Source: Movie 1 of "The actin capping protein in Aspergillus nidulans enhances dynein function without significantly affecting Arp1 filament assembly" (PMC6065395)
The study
The authors ask whether capping protein belongs to dynactin, the complex that works with dynein, and what deleting its alpha subunit gene (capA) does to dynein-dependent processes in living hyphae. Early endosomes are a cargo of the microtubule motors dynein and kinesin-3.

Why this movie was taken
It is the wild-type reference, to be compared with similar movies of the ∆capA mutant and of the ∆p25 dynactin mutant. The grey signal is TagGFP2-RabA, an early endosome marker expressed from the endogenous rabA promoter. Single panel, one fluorescence channel. Cells were grown overnight at 37 °C in minimal medium with glycerol and filmed at 37 °C with a 100x objective, binning 2x2. There are 30 frames, each with 0.1 s exposure and a stated 0.3 s interval between frames; the paper's movement counts use 16 s, so the exact frame period is unsure. Playback is sped up 10-fold. No clock or scale bar is shown.

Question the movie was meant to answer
How are labelled early endosomes distributed in a wild-type hypha, and do they change position over these seconds, and if so in which direction and how fast?

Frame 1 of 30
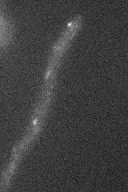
A wild-type hypha feeds its growing tip through long-range transport, and early endosomes are among the cargoes shuttled along its microtubules. RabA, a Rab5-type GTPase, sits on their membranes, so TagGFP2-RabA marks individual endosomes as puncta, while the fainter haze filling the hypha probably combines cytosolic RabA with out-of-focus endosomes. From other work in *A. nidulans*, microtubules near the tip point mostly plus end outward: kinesin-3 carries endosomes toward the tip, and dynein, with dynactin, carries them back. Dynactin's p25 subunit helps dynein engage endosomes, and without it they pile up at the tip. The experiment asks whether capping protein matters in the same way, so this cell sets the normal pattern.

At this moment endosomes are sparse and spread along the hypha. One bright punctum lies close behind the rounded end, presumably the growing tip, off to one side; another sits much farther back, with a weaker, elongated signal between them. That elongated signal could be a few clustered endosomes, a tubular one, or one blurred by movement during the exposure. The apex holds no large cluster, as expected if dynein is clearing arriving endosomes, but a single frame cannot show which ones are moving or in which direction.

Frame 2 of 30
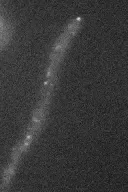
Early endosomes are already changing position within one frame interval, too far for simple diffusion of a vesicle, so motors are probably pulling them along microtubules. The bright punctum behind the tip is gone from its old place and one of similar brightness sits at the extreme apex. If it is the same endosome, it ran tipward by about two-thirds of a hypha width, as expected for kinesin-3.

Farther back, two bright puncta now lie roughly one to one and a half hypha widths more distal from the tip than the single bright endosome did. Its old site keeps a punctum about half as bright. The first signal may therefore have been two overlapping endosomes, one of which ran rearward, the direction dynein would drive, while the other stayed; new arrivals could look the same. The elongated signal between tip and rear now appears as two puncta, favouring a small group of endosomes, although one may have just arrived.

With one interval and an uncertain frame period, neither these identities nor a speed can be fixed. The lone apical endosome is an arrival, not an accumulation.

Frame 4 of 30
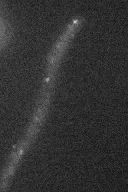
Individual endosomes in this hypha behave differently at the same time: some pause while others relocate within a single interval. The apical endosome, if it is one vesicle throughout, stays at the extreme tip for one more frame and then sits about half a hypha width back from it. That is the first sign of a possible turnaround, as expected if dynein picks up endosomes that kinesin-3 has delivered, but the step is small and partly sideways, so local wandering is not excluded.

Of the middle pair, only one punctum remains. It creeps slightly tipward, so it is nearly paused; its partner left, lost focus or joined it. A dim endosome farther back also holds its place, at the site the bright rear endosome first occupied.

The rear bright pair breaks up by the next frame: a weaker punctum stays near the tipward member's place, and another signal lies farther from the tip, where one compact endosome then stands out. This fits dynein-driven rearward transport of about half to one hypha width in two intervals, but the identities are ambiguous. The weak punctum on the flank beside it is not an arrival; it has held that place since the start, probably tethered or disengaged from motors. No endosomes have piled up at the apex.

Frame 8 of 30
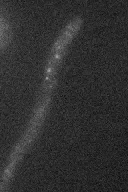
The endosome that reached the apex has probably now turned back, which strengthens the earlier hint of a turnaround. From just behind the tip, a bright punctum steps rearward along one flank. It then enters a group of weaker endosomes, which condenses into a fuzzy patch before resolving into separate puncta farther back. The nearer of these fits an even run of about half a hypha width per interval, a retreat of some two hypha widths since the apex; if the farther one is the same vesicle, it covered about three. Such a sustained directional run is best explained by dynein, although identity is lost within the group.

The apex is left without a bright endosome, so at least this delivery was cleared rather than stored. The middle endosome, by contrast, shifts slightly rearward and then creeps back tipward, and is essentially paused. A new punctum just tipward of it is probably a retreating neighbour, although separation of two endosomes is possible. Farther back, the brighter rear punctum leaves its site, and in the same interval a weak signal about one and a half hypha widths more distal brightens, so the endosome may have run there. A diffuse patch lingers at that place, probably endosomes slightly out of focus.

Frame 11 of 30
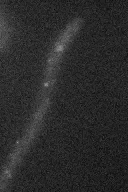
Early endosomes in this hypha now move in short bouts separated by pauses, and not all in the same direction. From the middle pair, one endosome has probably stepped rearward by about half a hypha width in the first interval, consistent with dynein, and then stays almost still. A weaker punctum tipward of it creeps toward the apex, so the previously paused vesicle may have dimmed and drifted; alternatively, that vesicle made a longer rearward run and its neighbour left focus.

The endosome nearest the tip holds for one interval. A broad signal then lies more than half a hypha width tipward and persists there, suggesting either a brief kinesin-3-driven reversal or the gathering of several vesicles, slightly out of focus. Farther back, the small flank endosome that held its place in the first frames is distinct again, within about a third of a hypha width of its old position, so a vesicle there is probably tethered or between motor engagements rather than newly arrived.

No bright endosome reaches the apex, so this stalling behind the tip is not the apical accumulation expected when dynein transport fails.

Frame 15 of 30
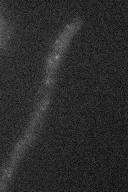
Early endosomes spend this interval mostly in short, slow displacements, with only one clear step. The broad signal behind the tip sharpens into a compact punctum, so it was probably an endosome or small cluster slightly out of focus. It creeps rearward, nearly stops, then steps back again, covering about two-thirds of a hypha width over four intervals. That is far slower than the earlier retreat from the apex, and could reflect brief dynein engagements, motors pulling against each other, or drift of the surrounding cytoplasm.

The bright middle endosome instead jumps about half a hypha width tipward in one interval, as expected for kinesin-3, then dims in place. A weak punctum later lies near its starting point, perhaps the same vesicle reversing, but the fading breaks its identity.

The small flank endosome holds still and then fades, through loss of focus, departure or bleaching. The rearmost patch persists, and the apex still gathers no bright endosomes.

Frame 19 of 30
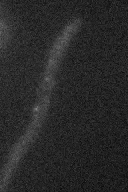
Dynein has probably resumed sustained transport of one endosome, after the slow stepping seen earlier. The bright punctum behind the tip runs rearward by about one hypha width in each of the first two intervals, too far and too steadily for diffusion or cytoplasmic drift. That favours intermittent motor engagement over a permanently stalled vesicle. A weaker endosome lies beside it partway; the brighter spot that follows could be the two overlapping, or one in better focus.

Only a dim signal then remains at that site, and next a bright punctum appears about one and a half hypha widths farther back. If this is the same endosome, it retreated about three and a half hypha widths in four intervals, but its identity is lost across the dim frame. Meanwhile the dim signal gives way to a weak endosome about half a hypha width closer to the tip, so neighbours may have separated in opposite directions.

The rearmost patch has vanished, and the apex remains free of accumulated endosomes.

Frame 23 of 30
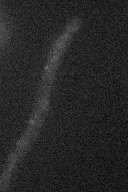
Two endosomes that had just separated continue in opposite directions, which supports the idea that each one's own motors, not shared cytoplasmic flow, set its direction. The rear endosome retreats a little under half a hypha width in each of the first two intervals, then nearly stops, dimmer, for the next two. A dynein-driven run is probably ending in a pause, through motor detachment, opposition from kinesin-3 or tethering; dimming alone cannot tell these apart from a slight loss of focus. It stops close to where the bright rear endosome lay at the start.

The endosome nearer the tip barely creeps tipward for three intervals. In the last, a weaker punctum lies just over half a hypha width closer to the apex along the same flank. If it is the same vesicle, kinesin-3 has probably engaged after a pause.

A faint endosome also stands out just behind the tip for a frame or two, then fades from view without any build-up. It could be a brief visit or a vesicle passing through focus, so it does not by itself show delivery and removal, but the apex still stores no endosomes.

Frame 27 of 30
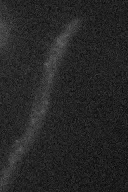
Most of the endosomes that can be followed are now paused, while a fainter one may still be carried rearward. The rear endosome, which was slowing earlier, holds its site on the flank for three more intervals and then dims in place. That confirms a pause, probably through tethering or loss of motor engagement, but whether it then left or lost focus is unknown.

The endosome nearer the tip also barely moves, creeping less than a quarter of a hypha width tipward over four intervals. If kinesin-3 did engage earlier, as I suggested, it produced a short step rather than a sustained run.

Farther back, a weak punctum on the opposite flank is followed by fuzzy signals roughly a hypha width, then somewhat less, farther from the tip each time. This fits a dynein-driven run, though such dim spots could be different vesicles. A faint flank endosome beside that path stays put, close to where one was held in the first half of the movie, which argues against bulk flow. The apex remains free of accumulated endosomes.

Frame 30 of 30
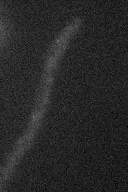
Most endosomes still visible are now nearly paused, with no clear long run. The rear endosome that had dimmed is distinct again at practically the same site, so it had probably slipped out of focus rather than been carried off. It then shifts about a quarter of a hypha width tipward and stops. Brief kinesin-3 engagement or local wandering could explain so small a step. The faint flank endosome behind it persists for one frame, then disappears.

Closer to the tip, another flank punctum vanishes as a dim one appears about two-thirds of a hypha width rearward. Dynein may have carried it, but the next frame shows no clear continuation. A faint spot appears further tipward at the end, perhaps a vesicle entering focus. Fewer distinct puncta now stand out, probably through departure or defocus, because the haze of the hypha itself hardly dims over these frames.

The movie therefore shows sparse endosomes in intermittent, probably bidirectional transport, with the fastest well-supported runs about one hypha width per interval. Absolute speeds remain uncalibrated. The apex never accumulates a bright cluster, consistent with working dynein, but this wild-type cell alone cannot reveal capping protein's role.

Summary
In this wild-type hypha, kinesin-3 probably carries RabA-marked early endosomes tipward along microtubules and dynein, with dynactin, returns them. This assignment rests on other work, since motors and microtubules are unlabelled. Times assume 0.3 s per frame. Sparse endosomes lie along the hypha at the start. By frame 2 (0.3 s), one has apparently reached the apex, and by frame 4 it sits slightly behind it. Through frame 8 (2.1 s) a probable retreat covers two to three hypha widths. Movement then becomes mostly short steps and pauses until frame 15 (4.2 s). Another probable rearward run of about three and a half widths follows by frame 19 (5.4 s), while a neighbour steps tipward. That run slows to a pause by frame 23 (6.6 s), and little clear transport remains by frame 30 (8.7 s). The hyphal haze loses about 30% of its brightness, but the brightest puncta lose far more, so bleaching alone does not explain why few stand out late; departure or defocus probably contributes. No bright cluster builds at the apex.

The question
Partly. Wild-type endosomes are scattered along the hypha without apical accumulation (frames 1, 4, 15, 23, 30), and they clearly change position. Rearward runs are best supported (frames 4–8 and 15–19). Tipward movement is likelier in short steps, plus one apparent arrival at the apex (frames 1–2, 11–15). The first retreat averages about half a hypha width per interval and the second about 0.9. If the hypha is about 2 µm wide, as the stated magnification and binning with the camera usual in this laboratory would suggest, these are roughly 4 and 6 µm/s at 0.3 s, or 2 and 3.5 µm/s if 30 frames span 16 s. Peroxisomes hitchhiking on early endosomes in this fungus average 1.7 µm/s on long runs (PMC9882315), so the longer interval is the more plausible. Without a scale bar or clock, the speed remains an estimate. In the companion movies, the ∆p25 hypha keeps a bright, almost immobile cluster at its tip in every frame, which this cell never does. The ∆capA hypha keeps many puncta along its length and often one at or near the apex, but no comparable cluster. One cell per strain cannot measure capping protein's effect.

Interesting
1. Endosomes may reuse pause sites. Puncta sit at nearly the same mid-hypha place in frames 3–11 and 19–22, at a rear one in frames 1–6 and 21–30, and at a flank one in frames 1–5, 9–14 and 25–28. Microtubule ends, organelle contacts or tethers could hold them. Confidence is low, because few endosomes are involved. Kymographs from many hyphae, with microtubules and nuclei labelled, would test for recurrence.

2. The apical visit is brief, with an apparent turnaround between frames 2 and 8. Dynein accumulates at microtubule plus ends, where it can meet its cargo (PMC7649786), so it could capture arrivals quickly. Confidence is moderate for clearance, low for mechanism. Faster two-colour imaging of dynein and RabA could measure dwell time before reversal.

3. Nearby endosomes apparently separate in opposite directions (frames 17–23). Each may regulate its own motors, or they may ride antiparallel microtubules. Confidence is moderate that they separate, low about cause. Photoactivating single endosomes beside labelled microtubule plus ends could distinguish these.

